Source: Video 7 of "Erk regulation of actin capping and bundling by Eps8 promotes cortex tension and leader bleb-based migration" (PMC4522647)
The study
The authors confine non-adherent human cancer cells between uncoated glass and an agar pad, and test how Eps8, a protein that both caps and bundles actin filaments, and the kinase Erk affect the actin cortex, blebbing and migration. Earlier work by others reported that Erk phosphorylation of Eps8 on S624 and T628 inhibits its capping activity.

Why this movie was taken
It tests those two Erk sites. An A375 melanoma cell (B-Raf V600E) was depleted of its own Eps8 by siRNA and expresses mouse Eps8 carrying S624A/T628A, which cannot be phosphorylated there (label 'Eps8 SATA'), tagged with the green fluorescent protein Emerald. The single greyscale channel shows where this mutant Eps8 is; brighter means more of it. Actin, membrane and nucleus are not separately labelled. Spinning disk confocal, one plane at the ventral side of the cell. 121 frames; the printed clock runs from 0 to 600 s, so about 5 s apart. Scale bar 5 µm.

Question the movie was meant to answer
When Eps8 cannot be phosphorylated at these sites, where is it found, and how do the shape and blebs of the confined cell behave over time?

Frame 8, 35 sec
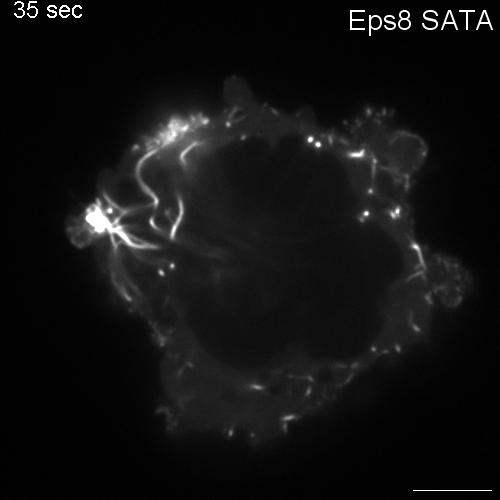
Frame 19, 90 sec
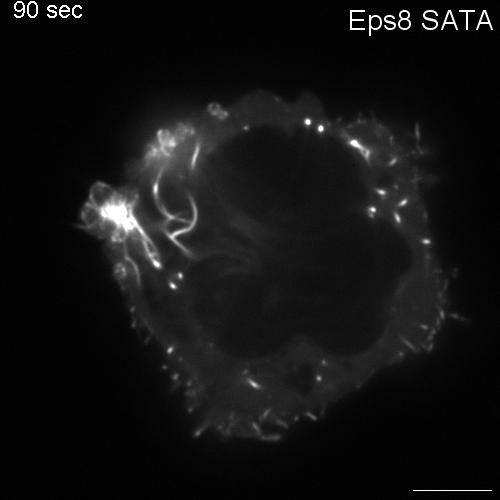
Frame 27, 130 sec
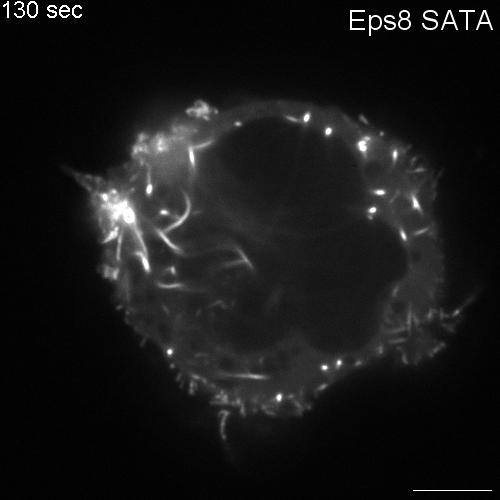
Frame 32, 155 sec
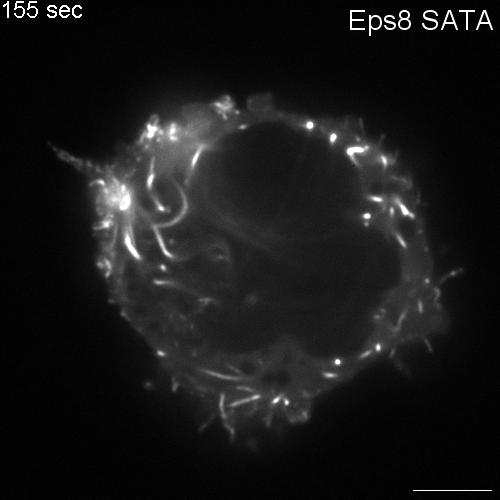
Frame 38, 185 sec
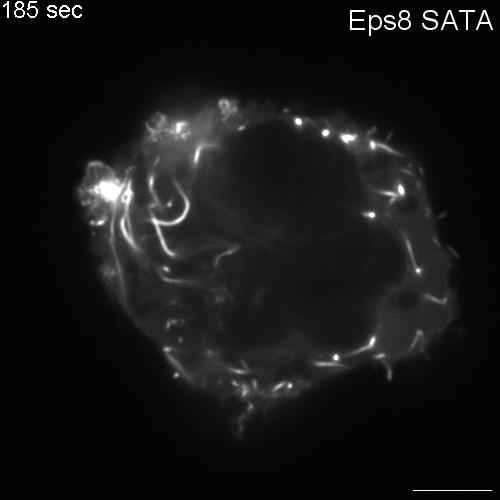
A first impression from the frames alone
The Eps8-bearing bundles coarsen from many short marginal rods to a few long cables along the nuclear edge. Seen: at about 50-170 s the lower and right margins carry many short rods and spikes. After about 300 s those margins are much smoother and the mutant Eps8 is concentrated in fewer long cables, spots and clumps. From about 320 s many of them trace the edge of the dark nuclear area, with interruptions. The notes report single joining events but not this overall trend. Established: crosslinking plus contraction can coarsen actin bundles. Inference: Eps8 that escapes Erk inhibition may favour a slow change from a distributed cortex to a belt, possibly guided by the nucleus, which leaves outer membrane less supported.

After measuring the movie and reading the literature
Short edge rods give way to longer cables
In the one cell filmed, a confined melanoma cell carrying Eps8 that Erk cannot phosphorylate at two sites, many short Eps8-marked rods near the cell edge give way over about five minutes to about half as many, longer cables lying deeper in the cell; how this happens was not established.

This rests on one cell in one plane. There is no second SATA cell, no matched wild-type time course, no z-stack and no actin or myosin channel, so cause and generality are untested.

Within that cell the change is real. About two minutes in, its right and lower margins bristle with short Eps8-bearing rods and spikes. By five to six minutes most have gone, and longer curved cables run between a smoother edge and the dark nuclear area. With each frame normalised to its own haze, objects on that side fall from 29 to about 15, length-weighted length rises from 2.5 to 5-7 µm, and cable length within 1 µm of the edge falls from 21 to 9 µm. Three thresholds agree. Number, rim share and nuclear share still change when the narrowing edge-to-nucleus gap is held fixed; the length trend weakens to 0.34.

Several results narrow the reader's wording. The change is not steady: most of the fall in number lies between 100 and 350 s, length peaks and drops back, and the first 50 s already had longer objects. The brightest elongated objects lengthen without becoming fewer. At the end nuclear enrichment is only 1.2 times chance.

How it happens is open. Coarsening by joining is my best guess, at about 45%: total length falls only 18% as number halves, and in the region viewed frame by frame a short rod becomes a cable meeting a bright spot. But the direct test did not settle it. Between frames 21 and 65 I counted 187 merges and 176 splits, 137 losses and 133 gains: a small net merging inside heavy turnover. Bundles lying down into the plane remain possible, since round spots become fewer overall, although those beside the nucleus hardly do. The idea that loss of edge rods frees the membrane to bleb failed its check.

The source paper already reports the end state, SATA-Eps8/actin cables without myosin II in about 70% of overexpressing cells; it shows a ring in its time overlay and suggests redistribution from the cortex. Other figures I opened add no time course. Filopodia merging into arcs is known in adherent melanoma cells, arc fusion in others, and Eps8 filopodia and cables in fixed cells. What is left is the time course in one cell: a modest new case of a known kind.

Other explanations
1. Reorientation or z-motion (about 25%). Bundles seen end-on as spots lie down into the plane, or rods leave it. For: bright spots line the nuclear edge early and sit at cable ends; round spots fall overall (rho -0.73) while bright elongated ones lengthen. Against: spots within 1 µm of the nuclear area hardly fall (about 3-4 to 2-4, rho -0.24). Cannot be excluded.

2. Independent turnover (about 20%). Rods vanish and cables grow without joining. For: very large two-way turnover, net merging barely above its own noise; total length declines. Against: net loss is smaller than net merging (4 vs 11), weakly.

3. Geometric squeeze (about 8%). Footprint 375 to 350 µm2 and gap 3.8 to 2.9 µm. Against: number, rim and nuclear trends remain with gap held fixed. For: the length trend weakens to 0.34.

4. Display scaling or bleaching (<3%): haze-normalised, same at three thresholds.

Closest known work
- PMC4522647 (source; opened): nearest. Same mutant cables, ring and redistribution idea. Left as new: only the time course in this one cell.
- PMC2910478 (opened at passages): nearest dynamic precedent. In B16F1 melanoma, lateral filopodia merge into actin arcs with myosin II. Differs: adherent, lamellipodial, myosin-rich.
- PMC1274305 (opened at passages): Eps8 gives filopodia-like structures and snake-like cables, with cytoplasmic cables with Abi1; fixed cells, dynamics left open.
- PMC4714978 (opened at passages): arcs fuse during centripetal flow into thick contractile bundles.
- PMC2696597 (opened at passages): SATA associates more with actin-rich structures and inhibits BDNF-induced filopodia; no cable coarsening in the passages seen.
- PMC2879411 (opened at passages): bundling and capping structure; nothing on coarsening found.
- PMC5187503 (abstract only): competition of diffusion, bundling and steric hindrance sets network morphology.

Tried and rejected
- First cell outline included the halo; replaced.
- First full metric run gave no output; rerun as checks. Spot count failed on syntax; rerun as a check.
- Joining as a demonstrated cause: merge and split counts inconclusive.
- Tilting of upright spots beside the nucleus as the main cause: those spots hardly fall, but overall spots do, so not excluded.
- Loss of marginal rods lets blebs form: no correlation.
- Clean control separation by the interior ridge metric: not obtained.
- Strong nuclear guidance: 1.2x chance.

